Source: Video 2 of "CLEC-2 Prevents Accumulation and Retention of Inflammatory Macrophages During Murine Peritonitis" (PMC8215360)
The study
The authors grow macrophages from mouse bone marrow, make them inflammatory with lipopolysaccharide (LPS), and test how contact with platelets, or with recombinant CLEC-2, affects their behaviour. CLEC-2 on platelets binds podoplanin, a membrane protein present on inflammatory macrophages. They also study LPS-induced peritonitis in mice.

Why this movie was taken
To look at the actin cytoskeleton of a live inflammatory macrophage in the presence of platelets; a companion movie shows macrophages without platelets. Bone marrow-derived macrophages from LifeAct-GFP mice (green, reports filamentous actin) were treated with LPS (1 µg/ml) for 24 h. Wild-type platelets are shown in red. Single panel, diSPIM light-sheet microscopy, one image per minute for about 1 h. The printed clock runs from 00:00 to 01:01, read as hours:minutes from the stated interval. Scale bar 20 µm. The exact moment of platelet addition is not stated.

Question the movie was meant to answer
What do the shape, actin and position of an inflammatory macrophage do over about an hour in the presence of platelets?

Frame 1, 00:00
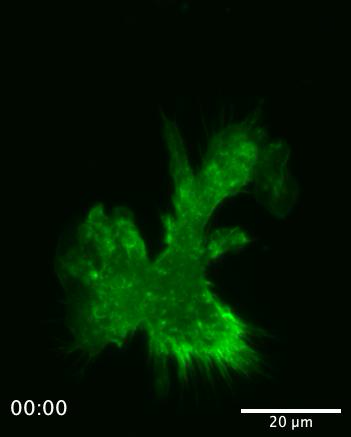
This bone marrow-derived macrophage, inflamed by 24 h of LPS, is firmly spread and extends in several directions at once, with no single front. LifeAct-GFP reports its filamentous actin, the network that pushes membrane forward when it polymerises and, with myosin, pulls the cell body when it contracts. LPS-treated macrophages typically spread widely and adhere strongly, and they carry podoplanin, whose short tail is known from other work to bind ERM proteins and so couple the membrane to cortical actin. Platelet CLEC-2 binds podoplanin from outside; the experiment asks whether platelets' presence changes this cell's actin, shape and position.

The macrophage now spans about 50 µm, with broad lobes, a tapering arm and a long extension ending in a thin, sheet-like flap. Actin is densest along one basal margin, where bundles radiate outward as spikes; these could be filopodia probing the substrate or retraction fibres left by a withdrawing edge, which one frame cannot decide. Small actin puncta across the body may be podosomes or endocytic patches. The lobe beside the deep cleft looks continuous with the body, although a closely apposed second cell is possible. No platelet signal is evident on it yet, so this serves as a starting state, though not necessarily a platelet-free one.

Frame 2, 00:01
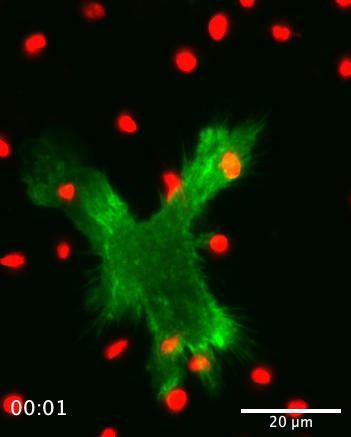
The platelets have arrived, and the macrophage has meanwhile moved its protrusions without losing its spread. About 20 platelets appear across a field that had none, so the first frame was probably taken before they were added. The cell's arms shift by more than 10 µm, fast for a macrophage in one minute, and a faint fixed speck beside the cell also jumps about 3 µm. That fits the dish being disturbed by the addition, so the clock may hide a pause, and the remodelling cannot be credited to platelets.

One lobe has become a long arm ending in a faint sheet, clearly continuous with the body. The opposite flap and tapering arm are gone, and fine spikes mark ground the cell's flank previously covered, so those are probably retraction fibres. LifeAct now shows lengthwise bundles in both arms and fewer puncta centrally. Several platelets overlap or abut the protrusions, one wedged against an arm's base, placing CLEC-2 within probable reach of podoplanin. Overlap alone shows neither binding nor uptake.

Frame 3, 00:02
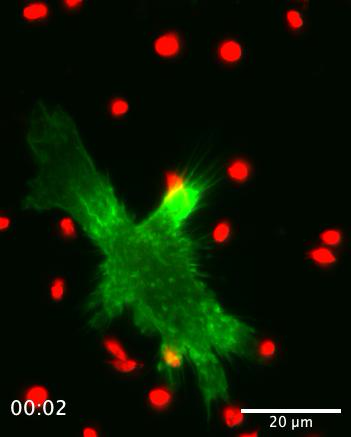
The macrophage is pulling in one arm while pushing out others, so its protrusions are being redistributed rather than lost. The arm beside the wedged platelet has shortened by more than 10 µm into a compact, LifeAct-dense stump. Fine fibres fan out over the ground it left, so these are most likely retraction fibres still anchored to the substrate. Actomyosin contraction with adhesion release probably drives this; the brightness may reflect actin packed into a thicker stump as much as new polymerisation. Meanwhile the opposite arm's thin sheet advances several micrometres, and the opposite end extends a lobe and a tapered process.

The wedged platelet stays against the stump while most others shift, suggesting attachment. The platelet over the arm was probably not engulfed, since one now lies free nearby. Retraction beside a held platelet fits a CLEC-2 effect but equally ordinary protrusion turnover. Single protrusions again move more than 10 µm in a minute, but the outline as a whole changes less than in the previous step, so a hidden pause before 00:01 stays possible.

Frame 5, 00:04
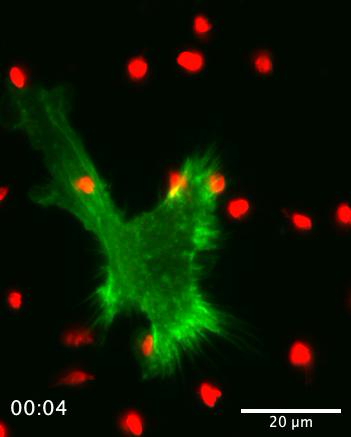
The macrophage has reversed its pattern: it is withdrawing the end opposite the long arm while spreading again where it had just contracted. The far lobe and tapered process pull back by roughly 7-10 µm, and LifeAct brightens along the retreating margin. Long fibres trail over the ground it left, which suggests myosin-driven contraction against adhesions that release late. The compact stump loosens within a minute into a broader, spiky lobe and the adjoining flank pushes out, so its earlier brightness was probably largely packed actin. The long arm stays out and narrows, with clearer lengthwise bundles, probably under tension.

The wedged platelet holds its place throughout, strengthening the case for attachment, yet the membrane beside it has re-expanded. That weakens the idea that this contact imposes lasting retraction. Other platelets now overlap the arm and the re-spread lobe, without showing binding or uptake.

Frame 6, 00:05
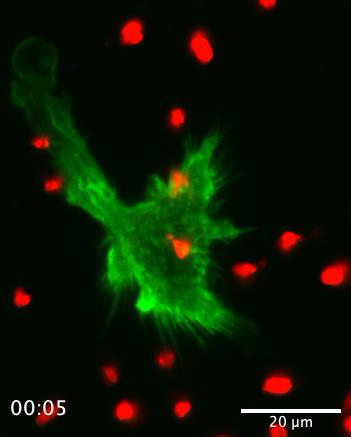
The macrophage is drawing in its far end while pushing out the tip of its long arm and the re-spread lobe, so its extension now favours one side. The far lobe pulls back by roughly another 10 µm. One corner collapses into a compact, LifeAct-dense knob and fibres still trail over the vacated ground, again fitting contraction against late-releasing adhesions. The platelet beside that corner is no longer there; one now lies near the fibre ends, but its identity is uncertain.

Meanwhile the arm loses its side branch, and its tip gains a rounded expansion about 10 µm long, with a faint actin rim and a dim interior. This could be a pressure-driven bleb building a cortex or a thin, ruffle-edged lamella. The re-spread lobe sharpens, and the neighbouring flank grows a pointed process.

The wedged platelet still holds while membrane extends on both sides of it, further weakening a local retraction effect. Another platelet now overlaps the cell body, without establishing uptake.

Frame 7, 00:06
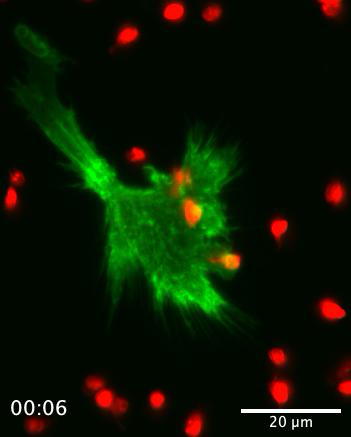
The macrophage is tightening its long arm and drawing in the far margin while pushing new membrane out on the flank. The arm's tip expansion shrinks within a minute to a narrow, actin-rimmed loop, either a bleb being retracted or a thin lamella folding back. LifeAct condenses into bundles at the arm's base and short spikes appear along its sides, consistent with actomyosin contraction. At the far end the dense knob disperses, so it was transient, and the margin retreats a few micrometres over trailing fibres. The re-spread lobe opens into a spiky fan.

The flank's pointed process is gone, and a rounded lobe now reaches several micrometres out beneath or around a platelet that was probably just off the edge. LifeAct appears strong at this overlap, while free platelets show none. This may be an actin-rich contact or early cup, but superimposed membrane is equally possible. The wedged platelet holds its place but looks dimmer and more broken up, perhaps from depth or deformation; uptake remains unproven.

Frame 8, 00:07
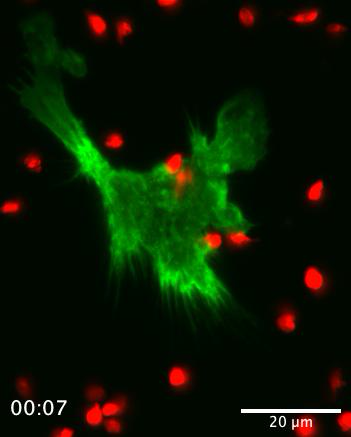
The macrophage is swapping spiky, fibre-rich edge for broad sheets, spreading on the re-expanding side while still drawing in its far margin. The sum of these changes since 00:02 is travel: the body's centre has moved about 13 µm away from the withdrawing end, judged against a fixed speck beside the cell. The spiky fan gives rise to a smooth-edged lobe that advances about 6 µm in a minute. Its faint, even LifeAct fits a thin lamella built by branched actin growth, though pressure-driven expansion could help. At the long arm's tip, the loop gives way to a faint sheet with a small side lobe, which favours a folding lamella over a bleb. Dense bundles persist at the arm's base, and the far margin retreats another 2-3 µm over its fibres.

The flank lobe that overlapped a platelet has gone, replaced by a small pointed lobe nearby. That platelet probably shifted several micrometres along with its free neighbours, so my early-cup idea now looks unlikely. The platelet over the body has also left its place, arguing against uptake. The dim, wedged one alone stays put, but it keeps its place on the dish while the body moves past it, so it may be stuck to the substrate with the cell spreading over or under it. Membrane spreading nearby still shows no local inhibition.

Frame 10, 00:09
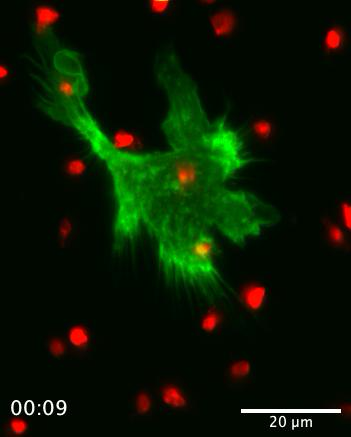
The macrophage is swapping one protrusion for another on its re-expanding side, so probing continues without a settled front. The smooth lobe narrows, then collapses into a spiky, LifeAct-dense stump, probably through contraction. Beside it, a new sheet emerges by 00:08 and becomes an arm nearly 20 µm long by 00:09, extending about 10 µm in the last minute. The small flank lobe also shrinks, then reopens as a broad sheet. At the long arm's tip, a closed actin-rimmed loop reappears, perhaps a folding ruffle or macropinocytic cup, though a bleb remains possible. The far margin retreats another few micrometres.

A flank platelet that touched the edge now lies 2-3 µm inside it, dimmer and increasingly overlapped by LifeAct while its neighbour has left. This suggests a second held platelet and reopens the early-cup idea I set aside, although identity with the earlier platelet is uncertain. The wedged platelet stays dim within the cell outline. Both could be engulfed or merely overlapped. Vigorous protrusion still argues against any general arrest by platelets.

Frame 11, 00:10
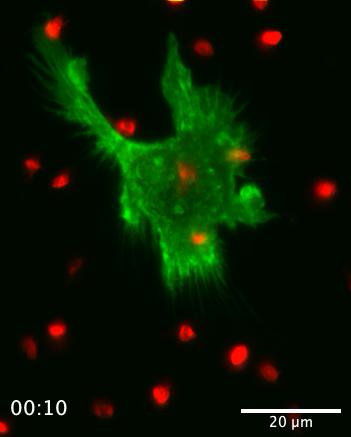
The macrophage is recycling its protrusions again, yet its body has travelled, and a contacting platelet now seems to be moving inward with it. Steady withdrawal of the far end has left the body's centre about 19 µm from its 00:02 position. The dense stump opens into a spiky fan within a minute, its LifeAct dispersing, while the neighbouring new arm tapers to a point and its tip gains only about 3 µm. The flank sheet draws in and forms a curled, actin-dense rim around a dim centre. The long arm's loop likewise condenses into a dense small lobe, so both fit folding ruffles or macropinocytic cups better than simple blebs, though no sealed vesicle is shown.

The flank platelet lies about 2 µm deeper while the nearby far margin barely moves, consistent with transport by retrograde actin flow or early uptake. Its LifeAct overlap weakens, as could happen when a cup's actin disassembles, but a depth change would look similar. The wedged platelet still keeps its place on the dish, so it is not being carried with the body, and another now overlaps the re-spread edge. The platelet over the long arm has left that position, so that overlap was probably not stable capture.

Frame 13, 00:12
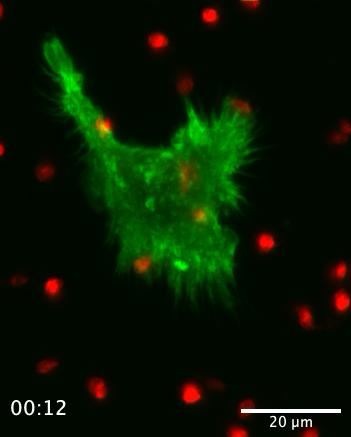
The macrophage is exchanging its arms for a broader far edge, so the end that had been withdrawing is spreading again. The newer arm collapses by more than 10 µm within a minute into a LifeAct-dense knob, then loosens to a thin spike, probably contraction followed by actin unpacking. Meanwhile a spiky lobe grows from the opposite flank, fills the cleft beside the far lobe, and roughly doubles that margin's width. The curled flank rim opens into a sheet before being drawn in, favouring a ruffle over a closing macropinocytic cup. The long arm narrows and shortens slightly.

The inward-moving platelet travels steadily, about 5 µm in two minutes, while the far margin does not retreat. This strengthens the case for a cell-coupled platelet, carried by retrograde flow or inside a phagosome; uptake remains unproven. The wedged platelet holds but looks more diffuse. Other platelets newly overlap the arm and far edge, while vigorous spreading continues.

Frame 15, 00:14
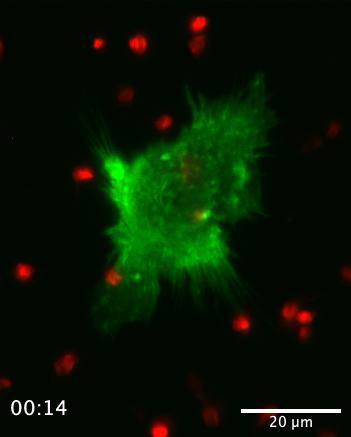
The macrophage abandons the long arm it has kept since 00:01 and spreads broadly elsewhere. The arm shortens by more than 10 µm in each of two successive minutes, ending as a LifeAct-dense stump trailing fine fibres. This fits my earlier guess that it was under tension: adhesions probably gave way as actomyosin contracted. A ruffle-edged lobe appears at its base at 00:13 and vanishes a minute later. Meanwhile the re-expanding side fills the notch beside the former arm and widens, and the far end sends out a faint sheet about 10 µm long, probably a thin lamella.

The platelet riding the arm is gone from the stump, so retraction did not bring it in. The one at the far edge shifts broadly with free platelets, suggesting loose overlap. By contrast, both platelet signals within the body stay nearly in place. The inward-moving one has stalled and gains a bright LifeAct spot beside it, perhaps phagosome-associated actin, though a neighbouring podosome or superimposed ruffle would look similar.

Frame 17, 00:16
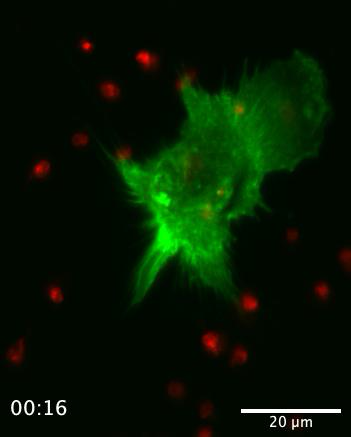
The macrophage now biases its spreading toward one side and draws in the opposite flank, the clearest polarity since the long arm collapsed, though two minutes do not make a lasting front. The re-expanding side throws out a broad sheet that gains about 10 µm, mostly in the first minute, then builds a LifeAct-rich rim, fitting a lamella with edge ruffles. The old stump pulls inward, leaving a dense actin patch well inside the former edge, perhaps contracted cortex or a dorsal ruffle. At the far end, the thin sheet lengthens, then shortens by over 10 µm into a narrow arm with lengthwise bundles and a dense base, probably through actomyosin contraction. Beside it, membrane advances along existing fibres toward a platelet, suggesting some spikes serve as tracks for re-spreading.

Both internal platelet signals stay nearly in place despite this remodelling. The stalled one's LifeAct spot overlaps it, then fades, compatible with transient phagosomal actin; a smaller signal appears nearby, either a fragment or another platelet.

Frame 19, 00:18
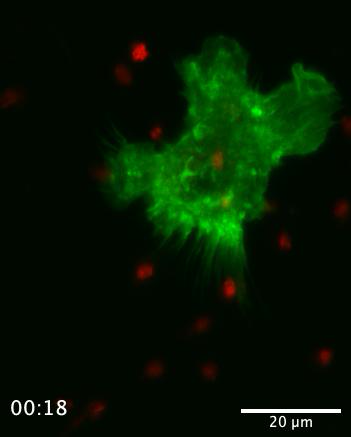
The macrophage now hauls in its far end while splitting its leading side into separate lobes, so the rear looks more settled than the front. The narrow arm there retracts by about 15 µm in the first minute into a LifeAct-dense knob, which then disperses along the margin. Beside it, the lobe draws back about 10 µm and leaves long parallel fibres, as expected when actomyosin contracts against late-releasing adhesions.

On the opposite side, a new blunt lobe advances about 7 µm in the last minute, while the broad sheet narrows and its rim folds into an actin-rich ridge, probably a ruffle. A third lobe broadens along the flank, so I overstated the single bias.

The stalled platelet signal moves about 4 µm inward, mostly as the arm collapses, suggesting that it travels with the cell. The formerly wedged platelet remains as a dim, spread smear at its old place on the dish, while a separate compact platelet appears beside it and moves from about 3 to 6 µm away. Neither case proves uptake, and remodelling continues undamped.

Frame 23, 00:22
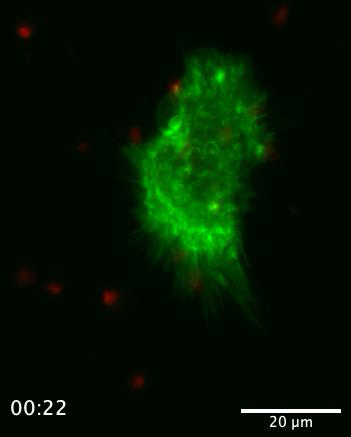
The macrophage turns from a three-armed cell into a compact, elongated one, because retraction now outruns new protrusion. The broad leading sheet first curls into an actin-rimmed ring, then collapses by 00:20 into a LifeAct-dense patch that disperses over trailing fibres. The flank lobe advances about 7 µm as a smooth sheet, tapers, and withdraws mostly in the last minute. The far end re-extends before condensing into an actin band, so I was wrong to call that rear settled. Overall width falls from nearly 50 to about 30 µm, probably through actomyosin contraction, with substrate attachments persisting as fibres.

The stalled platelet signal stays within a few micrometres through this upheaval, while its adjacent LifeAct spot repeatedly brightens. An F-actin coat surrounds phagosomes before they fuse with lysosomes in macrophage-like HL60 cells (PMC7744523), so uptake is possible, but a surface-held platelet would look similar. The signal has lost about three-quarters of its brightness since 00:10, as have free platelets to a similar degree, so its fading is probably bleaching and says nothing about digestion. The compact platelet near the body's centre has left by 00:19; the wedged one's smear fades in place toward background. This compaction could be a platelet response or a pause in ordinary turnover.

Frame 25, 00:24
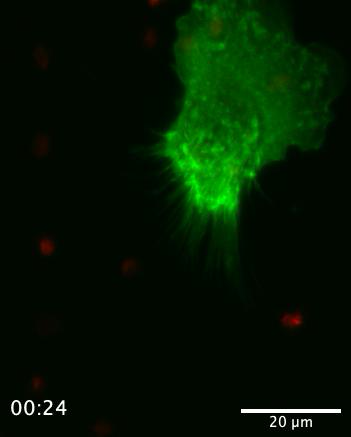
The macrophage turns its compact shape into clear front-rear polarity and begins to travel, so the contraction at 00:22 was brief and probably prepared this reorganisation. Protrusion comes first: within a minute the side opposite the actin band advances about 8 µm and opens a second lobe. By 00:24 both have merged into a broad front that reaches past the field's edge. Its faint, even LifeAct and smooth margin fit a thin lamella. The rear barely moves at first, but narrows as its LifeAct intensifies, then slides forward about 7 µm, leaving long fibres. That order suggests that traction from the new front, together with rear actomyosin contraction, breaks the old adhesions.

The stalled platelet signal moves about 7 µm forward, mostly with the rear's advance. This makes a substrate-held platelet unlikely and strengthens cell association, though uptake is still unproven. Other platelets overlap the front without halting it. Platelets might favour this polarity, but one cell cannot separate that from spontaneous migration.

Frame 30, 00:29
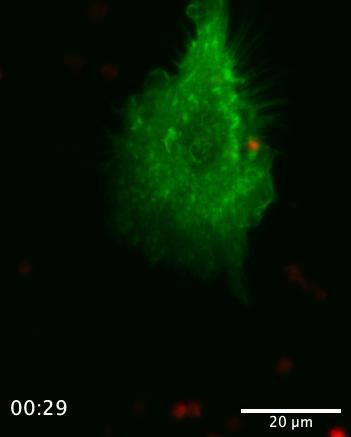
The macrophage reverses its polarity within five minutes: the former front is now a narrow, fibre-fringed tail, and the former rear is a broad sheet. The switch starts at the rear, where by 00:25 LifeAct loosens and a flank lobe opens while the front is still broad. An actin-rich arc also forms behind that front, probably a contractile band. The front then folds into actin-rimmed loops, probably ruffles, and collapses by 00:28 into a very dense patch that disperses along the edge. Meanwhile the old rear advances about 12 µm, refilling ground marked by its own fibres. Contraction has probably relaxed there as it rose at the front. The cell's travel since 00:22 was therefore real but brief: the body peaks about 15 µm along at 00:25 and has come back about 12 µm by 00:29.

The stalled platelet signal stays nearly in place until 00:28 while the body's centre slides back, which weakens the idea that the cell still carries it; it then can no longer be followed. Free platelets have by now lost most of their brightness too, so bleaching or a depth change explains the loss as well as digestion. A bright platelet now abuts the edge beside a LifeAct spot, but only after the reversal began, so it is unlikely to have triggered it.

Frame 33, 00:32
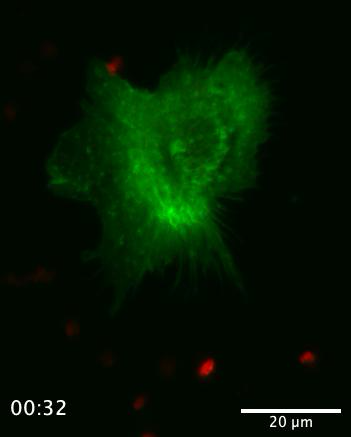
The macrophage gives up its front-rear axis again and spreads sideways, so polarity keeps changing direction without carrying the cell away. The narrow tail shortens by more than 10 µm and is absorbed into a spiky lobe. From 00:30, the neighbouring flank advances about 6 µm over its own fibres within a minute. The opposite flank pushes out steadily, roughly 12 µm in all, as a thin sheet. Meanwhile the sheet that looked like the new front at 00:29 gives way to long fibres behind a dense LifeAct band, which builds by 00:30 before the fibres are exposed. That order fits local actomyosin contraction pulling membrane off late-releasing adhesions.

The platelet that abutted the edge was probably not held: a similar signal crosses the cell to a far corner, roughly as free platelets drift. A compact LifeAct spot appears near the probable nucleus at several times without clear platelet signal, weakening my reading of such spots as platelet phagosomes.

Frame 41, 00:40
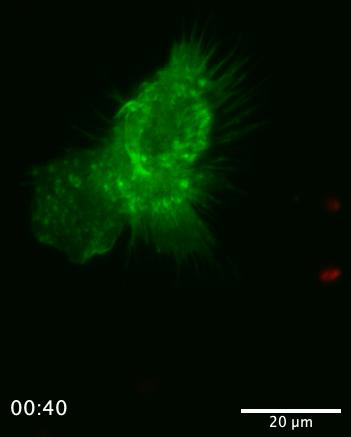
The macrophage spreads briefly once more, then contracts around its centre while keeping one broad front, so it regains front-rear polarity. The process touching the platelet tapers by 00:33 and is gone by 00:35, without visibly drawing the platelet in. The far flank still advances to 00:36, then withdraws more than 10 µm, leaving a comb of long retraction fibres. The trailing sheet narrows into an arm and collapses between 00:37 and 00:39.

Meanwhile the small side lobe, a narrow ruffled neck at 00:35, widens from 00:37 into a thin, puncta-rich lamella about 18 µm across. LifeAct condenses around the thick cell body as an oval rim, clearest from 00:39. This probably reflects cortical actomyosin drawing the body into a dome, which could push cytoplasm into the lobe; packed actin alone could also brighten the rim.

A dim platelet overlaps the trailing sheet at 00:35 and lies a few micrometres from its tip at 00:36, just before that arm collapses; the sequence is suggestive but one passing contact cannot show cause. No platelet is seen touching the cell from 00:37. Because the platelet label is now several-fold dimmer than at the start, fainter contacts could be missed, and earlier CLEC-2 signalling could persist.

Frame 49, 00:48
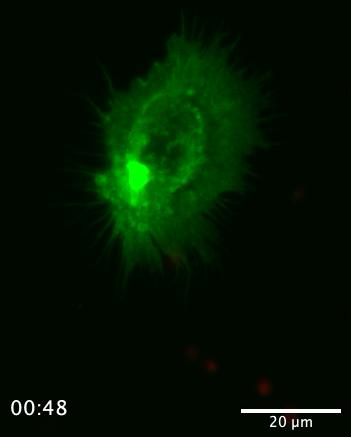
The macrophage reverses polarity again: it pulls in the broad lamella and spreads over its opposite flank, around a new, unusually persistent actin focus. The oval rim first splits into paired arcs beside the lamella by 00:41. By 00:43 a very dense LifeAct focus, about 4 µm wide, sits at the lamella's base, with bundles running into it by 00:45. The lamella narrows, then collapses by 00:47 into a lumpy stump that is largely absorbed by 00:48, while the opposite flank advances about 10 µm as a thin sheet over its retraction fibres.

The focus barely moves until 00:45, then shifts about 5 µm inward with the collapse. This fits an actomyosin node gathering the cortex and pulling on the lamella, although folded membrane or a large actin-coated phagosome could look similar. No platelet signal is evident there, though intense LifeAct could mask a faint one. A dim platelet overlaps the lower margin from 00:46 to 00:48, after the lamella had begun to narrow, so it did not start the reversal. The 00:40 polarity was therefore short-lived.

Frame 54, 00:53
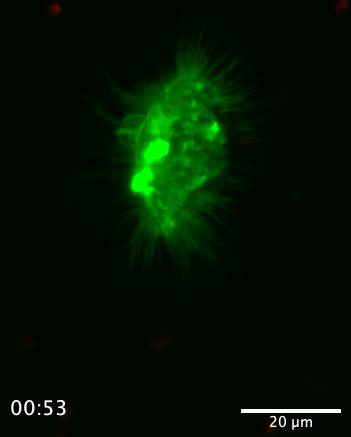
The macrophage abandons its last spread and contracts from nearly all sides, so its polarity gives way to a compact body around the actin focus. The broad sheet begins thinning and fraying by 00:50 and is mostly gone by 00:52. The opposite margin draws in too, and width falls from about 32 to 20 µm, tighter than at 00:22. Long retraction fibres ring the cell, so adhesion persists while actomyosin probably tightens the cortex.

The LifeAct focus loosens into bands at 00:50, intensifies by 00:51 and divides into two about 7 µm apart by 00:53, as the oval rim breaks into patches. This favours reorganising cortical actin or folded membrane over one large phagosome. A thin, looped ruffle on the nearby flank shows that protrusion continues.

The platelet at the lower margin is still there at 00:49 and leaves by 00:50, before most of the retraction, and only faint signals overlap fibres at the end. Sustained visible contact therefore seems unnecessary, but the platelet label is now dim enough to hide some contacts, and earlier CLEC-2 signalling remains possible.

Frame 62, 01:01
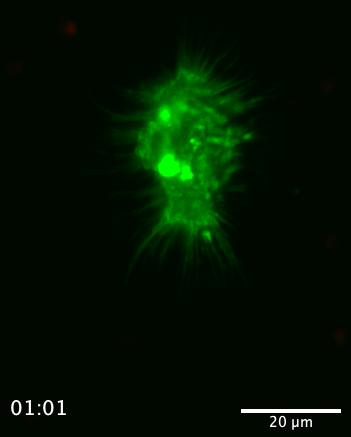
The macrophage stays compact while its cortex keeps churning, so contraction has limited its reach without stopping actin turnover. The body remains about 20 µm wide, ringed by fibres, and its centre moves only about 3 µm in eight minutes. By 00:56 its tapered end has become a waisted foot, and by 01:00 the edge curves inward between anchored fibres, suggesting tension against persistent adhesions. On the flank, a thin, actin-rimmed lobe swells to about 6 by 10 µm by 00:58 and is gone by 01:00, fitting a folding ruffle or a bleb.

The two LifeAct foci give way to one dominant focus by 00:55, several smaller ones, then unequal clusters at 01:01. This further favours contractile cortex or folded membrane over a stable phagosome.

No platelet visibly touches the body, though the label is now too dim to exclude contact. Over the hour, a cell spanning about 50 µm with many arms has become compact about 13 µm from where it started, after wandering much further and doubling back. In fibroblastic reticular cells, CLEC-2 inhibits podoplanin-dependent contractility and permits spreading (PMC8325952), unlike this ending; in cultured podocytes it causes rounding with loss of F-actin (PMC9792514), whereas LifeAct stays dense here. One macrophage cannot establish or exclude a platelet effect.

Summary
This LPS-treated macrophage continually trades protrusion against contraction, and by doing so it wanders. Actin polymerisation probably drives its thin sheets forward, while actomyosin pulls lobes into LifeAct-dense stumps that leave retraction fibres; myosin itself is not labelled. At 00:00 the cell spans about 50 µm, with several lobes and no visible platelets. By 00:06 it has a long, bundled arm and overlaps several platelets; from 00:02 to 00:10 its body moves about 19 µm as the far end withdraws. The arm collapses by 00:14 as other margins spread. The cell compacts at 00:22, builds a broad front and travels about 15 µm by 00:25, then reverses and comes back by 00:29-00:32. Further reversals follow to 00:48. A dense actin focus is present from 00:43, and retraction from nearly all sides leaves a compact body about 20 µm wide from 00:53 to 01:01. Most platelets pass by; one stays fixed to its spot on the dish while the cell moves past, and another moves inward from 00:09 until it is lost after 00:28. CLEC-2 engagement of podoplanin could modulate this cortex, but no signalling is measured.

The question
The movie partly answers it. Shape goes from broad and multi-armed to compact: the LifeAct area falls from about 1,300 to 720 µm². Actin shifts from bundles, puncta and spiky margins to dense central clusters. Position, judged against a fixed speck because the field itself drifts about 13 µm, ends about 13 µm from the start, but the body reaches nearly 30 µm from its 00:01 place at 00:25 and covers roughly 75 µm of path or more, most of it in the first half hour. In the companion movie, one LPS-treated macrophage without platelets holds nearly the same oval outline for an hour and ends within about 4 µm of its 00:01 place, though its actin clusters keep changing. The contrast fits platelets promoting remodelling and movement, but it compares one cell with another, crowded beside a neighbour, and the single pre-platelet frame is no baseline. Timing does not tie individual reversals or the final compaction to platelet contact. Platelet label fades several-fold, so late contacts may be missed.

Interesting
1. The macrophage repeatedly re-spreads over its own retraction fibres (00:16, 00:29, 00:48). These may preserve adhesion sites and guide reversals. Moderately sure of re-use, unsure of guidance. Test: image paxillin and integrins, and cut fibres by laser before re-spreading.

2. One platelet signal moves inward beside transient LifeAct spots, then disappears (00:09-00:28). This could be phagocytosis, but free platelets fade in parallel, the signal does not follow the body back after 00:25, and similar LifeAct spots occur without platelets. Low confidence. Test: pH-sensitive platelet dye, three-dimensional membrane imaging, and CLEC-2-deficient platelets.

3. The actin focus precedes near-global compaction, then splits and reforms (00:43-01:01). It may be a contractile node; folded membrane, light damage or delayed CLEC-2 signalling are alternatives. The platelet-free macrophage also has shifting actin clusters beside its probable nucleus without compacting, so a central cluster alone is not a platelet effect. Confident of the focus, unsure of its function. Test: myosin reporter, ROCK inhibition, podoplanin knockout, and low-light platelet-free controls.

